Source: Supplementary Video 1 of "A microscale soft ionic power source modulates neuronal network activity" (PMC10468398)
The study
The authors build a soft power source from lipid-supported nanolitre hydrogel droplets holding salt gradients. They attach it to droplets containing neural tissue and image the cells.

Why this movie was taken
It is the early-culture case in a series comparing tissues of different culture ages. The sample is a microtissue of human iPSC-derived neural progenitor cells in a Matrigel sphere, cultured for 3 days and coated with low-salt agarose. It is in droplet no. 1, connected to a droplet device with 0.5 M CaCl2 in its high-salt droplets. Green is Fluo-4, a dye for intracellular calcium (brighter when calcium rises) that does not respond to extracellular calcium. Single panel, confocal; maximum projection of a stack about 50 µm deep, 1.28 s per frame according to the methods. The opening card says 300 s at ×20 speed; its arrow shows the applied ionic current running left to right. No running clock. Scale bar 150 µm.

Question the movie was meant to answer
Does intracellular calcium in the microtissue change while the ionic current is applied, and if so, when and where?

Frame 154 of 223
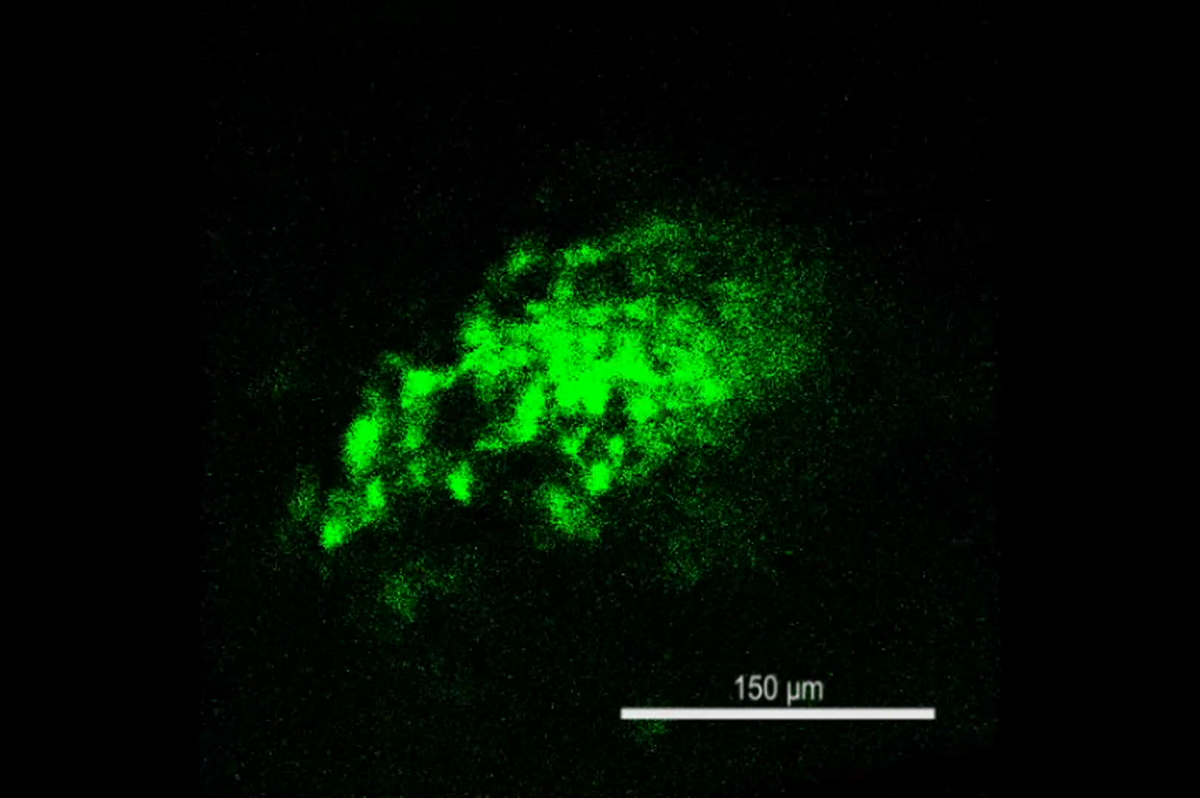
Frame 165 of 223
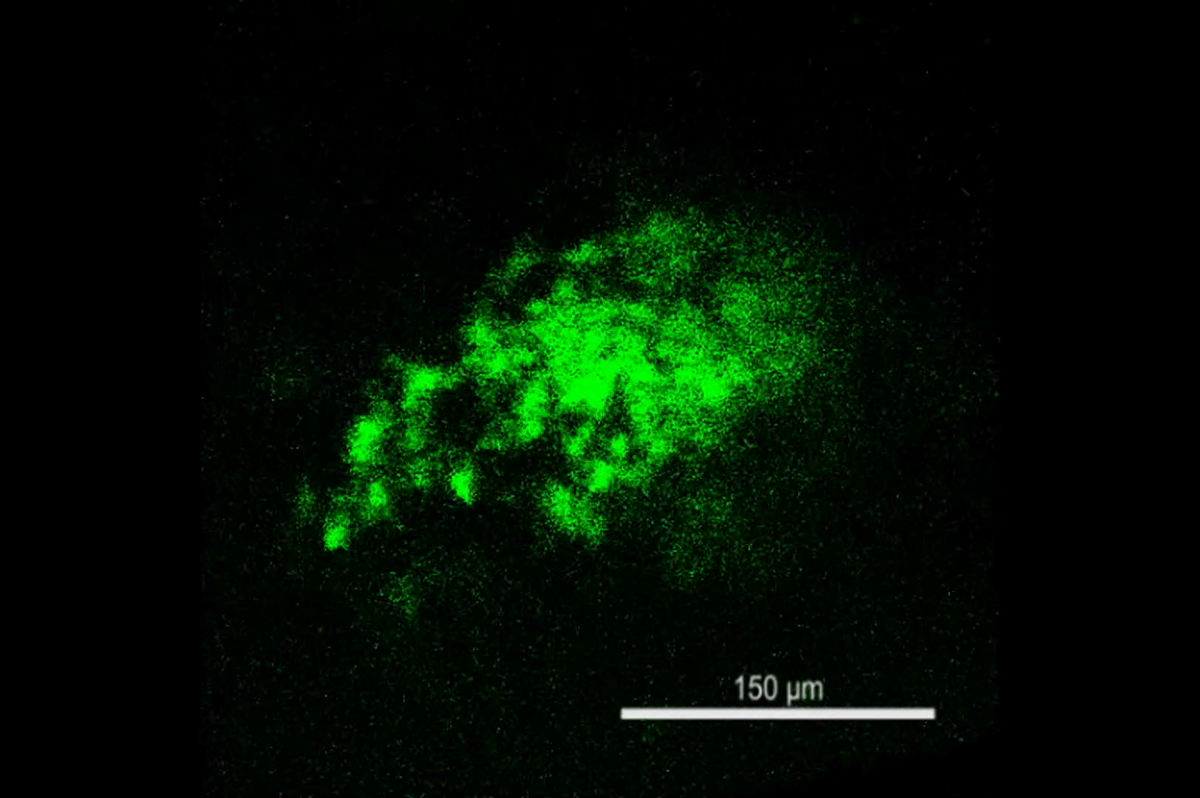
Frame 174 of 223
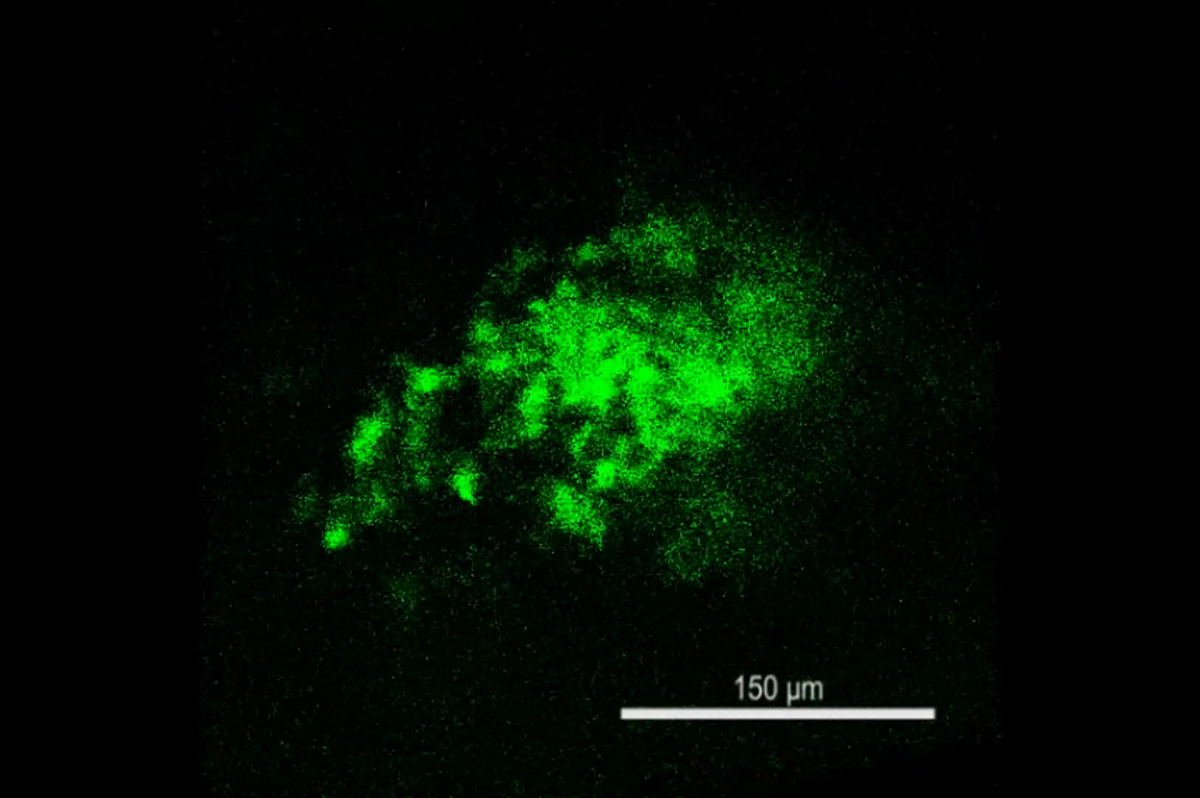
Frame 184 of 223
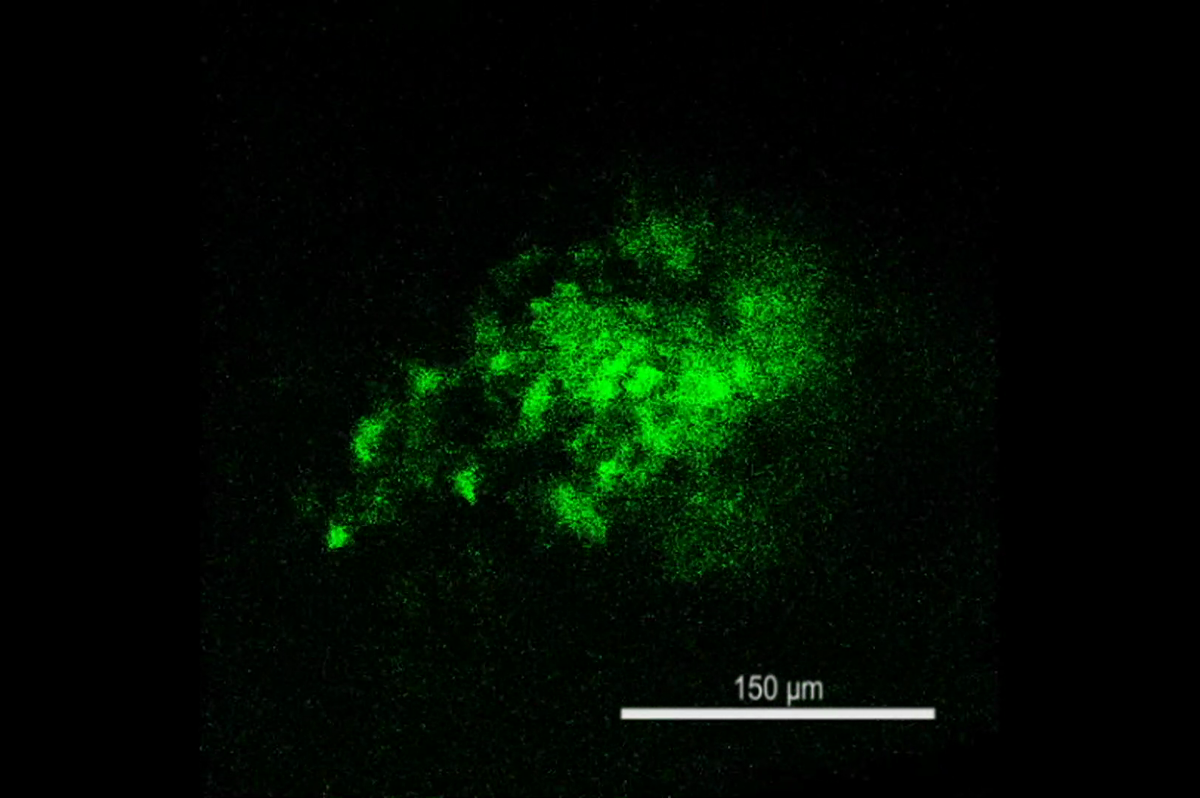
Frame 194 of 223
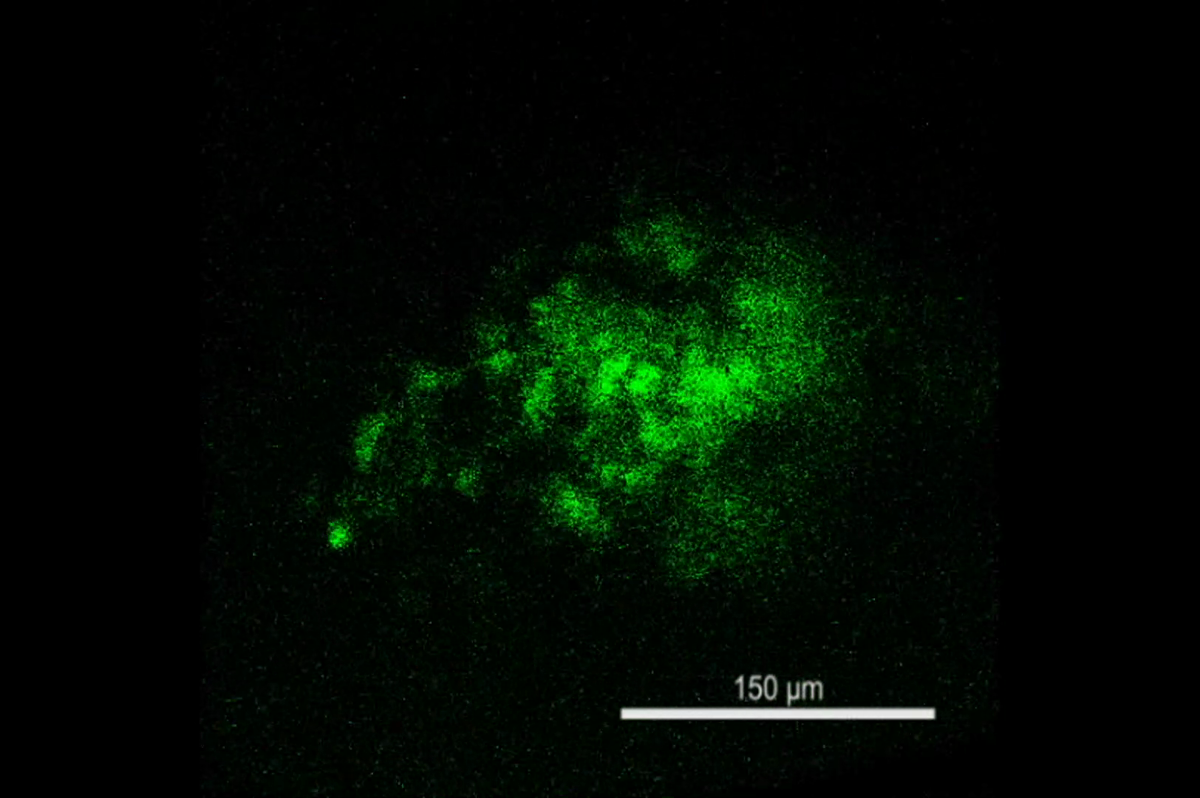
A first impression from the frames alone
First responders fall well below their starting brightness. The far-upstream cluster roughly triples, then returns to its start by about frame 154 and continues to about a quarter of it by frame 184; most upstream cells end at a fifth to a third of their start. Pumps ending a transient should leave cells near rest. Dye loss after calcium overload or osmotic stress would make the travelling signal partly a front of membrane injury. Initially raised calcium, bleaching or exit from the imaged depth are alternatives, but even bleaching would not spare downstream cells and the one persistent upstream cell.

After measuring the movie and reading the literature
Cells fade below resting brightness after calcium wave
In one three-day-old human neural tissue under a tiny salt-powered current, the calcium dye brightens in a wave and 41 of 63 measured spots, including 17 of 18 on the side where current enters, end dimmer than they began; dye loss would explain this, but no viability or remaining-dye test was made in the movie.

What cannot be decided comes first: no viability dye, ionophore step or light-only control exists for this movie, and there is no second day-3 movie. The fade is seen; its cause is inferred.

The first reader saw that cells nearest the incoming current flare and then become dimmer than they began. That is real. After correcting a rightward slide of the tissue, I followed 63 bright spots. Seventeen of 18 upstream spots end below their start, 16 of them below half; so do 21 of 22 in the middle and 3 of 23 downstream. The median of the upstream 17 is 0.10 of start, or about 0.3 if the display hid 20 grey levels. One upstream cell keeps 1.28.

Ordinary artefacts do not carry it alone. Left background is steady and no frames repeat; saturation caps only the brightest peaks. Dimmed cells remain as faint outlines in register with their early pattern. The persistent cell had the largest signal dose, and spots with more dose kept more, which bleaching would not give. The day-17 movie shows no comparable loss, and the paper's day-3 contact control is shown stable, though laser settings may differ.

Pumps should stop near rest. In 6 of the 17, brightness rose more than fourfold, so a fixed amount of dye began at most a quarter to a third or so saturated; falling to a tenth of that by calcium alone is hard. Loss or quenching of dye is my preferred reading, at about 50%.

Several measurements cut against it. Eleven of 17 rose less than fourfold, some because the display clipped them. Two spots faded with hardly any rise. A hidden offset of 40 grey levels would leave 0.49, which calcium recovery could explain, although few pixels are clipped to black. Crossing time follows position overall (rho 0.69) but is flat across part of the tissue. The tissue begins to shorten before calcium rises. The authors' viability tests show no excess death at this salt level.

One argument of the reader fails: downstream cells are not shown to be spared. They peak later and are still fading, more slowly, when the movie stops.

The paper describes only brightening. By eye, Figure 4 begins when the left cells are already bright and stops near frame 184, when 11 of 17 upstream spots were already below true start. Supplementary Figure 14b has single-cell traces I could not view. Possible dye leakage from field-damaged single cells is already in print; its ordering across a tissue is what remains. Whether it inflates the paper's centre-of-fluorescence shift is an open question I did not test.

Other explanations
1) Calcium returns to or under a raised start (18%). For: display offset and gamma unknown; 11 of 17 upstream spots rise less than 4x, so the saturation argument does not bind them tightly (three of them, at 354,433, 413,379 and 447,486, are capped or nearly so by the display). Against: the 6 with >4x rise.
2) Bleaching alone (5%). Against: the persistent cell had the largest dose compared (32,700 grey-level frames; upstream median 11,800, downstream 15,600) and ended 1.28; within x<600 dose correlates positively with remaining signal, rho 0.52; day-17 tissue does not fade; the paper's day-3 contact control is shown stable to 240 s. Limits: one persistent cell; doses clipped by display; laser settings per movie not given.
3) Leaving the imaged depth (12%). For: tissue moves and strains; the two spots fading with little rise could be tilting out. Against: 50 µm projection, in-register outlines, adjacent cell stays.
4) Dye kept but quenched by acid, ionic strength or the assay's suppression dye (10%). The supplement confirms a suppression dye. Suppressor entry would itself imply leaky membranes; not separable here.
5) Dye export, compartmentation or other (5%).

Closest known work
Nearest opened: PMC7247012 (passages): calcium-indicator-loaded single cells under nanosecond pulses; lower than expected signals at strong fields are put down to possible dye leakage or sequestration in damaged cells. Same: electric field, ion entry, suspected dye loss. Differs: kV/cm pulses, single cells, no ordering across tissue. Left as new: a below-start fade ordered from the inflow side in a tissue under a steady ionic current, in one movie.
PMC10468398 (source, opened): same movie; reports the wave, not the undershoot.
PMC7699241 (passages): calcium electroporation with Fluo-8; no fall below start in passages read.
PMC9313431 (passages): excitotoxic calcium deregulation; no dye loss in passages read.
PMC11606923 (search opening only): later soft droplet battery.
Other searches gave no closer case.

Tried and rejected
First trace script ran out of memory and first drift script failed; both redone. Rejected: repeated frames, falling left background; bleaching dose as sole cause; simple exit from focus for most spots. Not upheld: 'downstream cells spared'. Not tested: whether upstream loss inflates the paper's centre-of-fluorescence shift; an earlier statement of mine that it does is withdrawn as a finding and kept only as a possibility. An off-path reference beneath the scale bar failed because the bar dominated it. Fig. 4d frame matching was by eye.

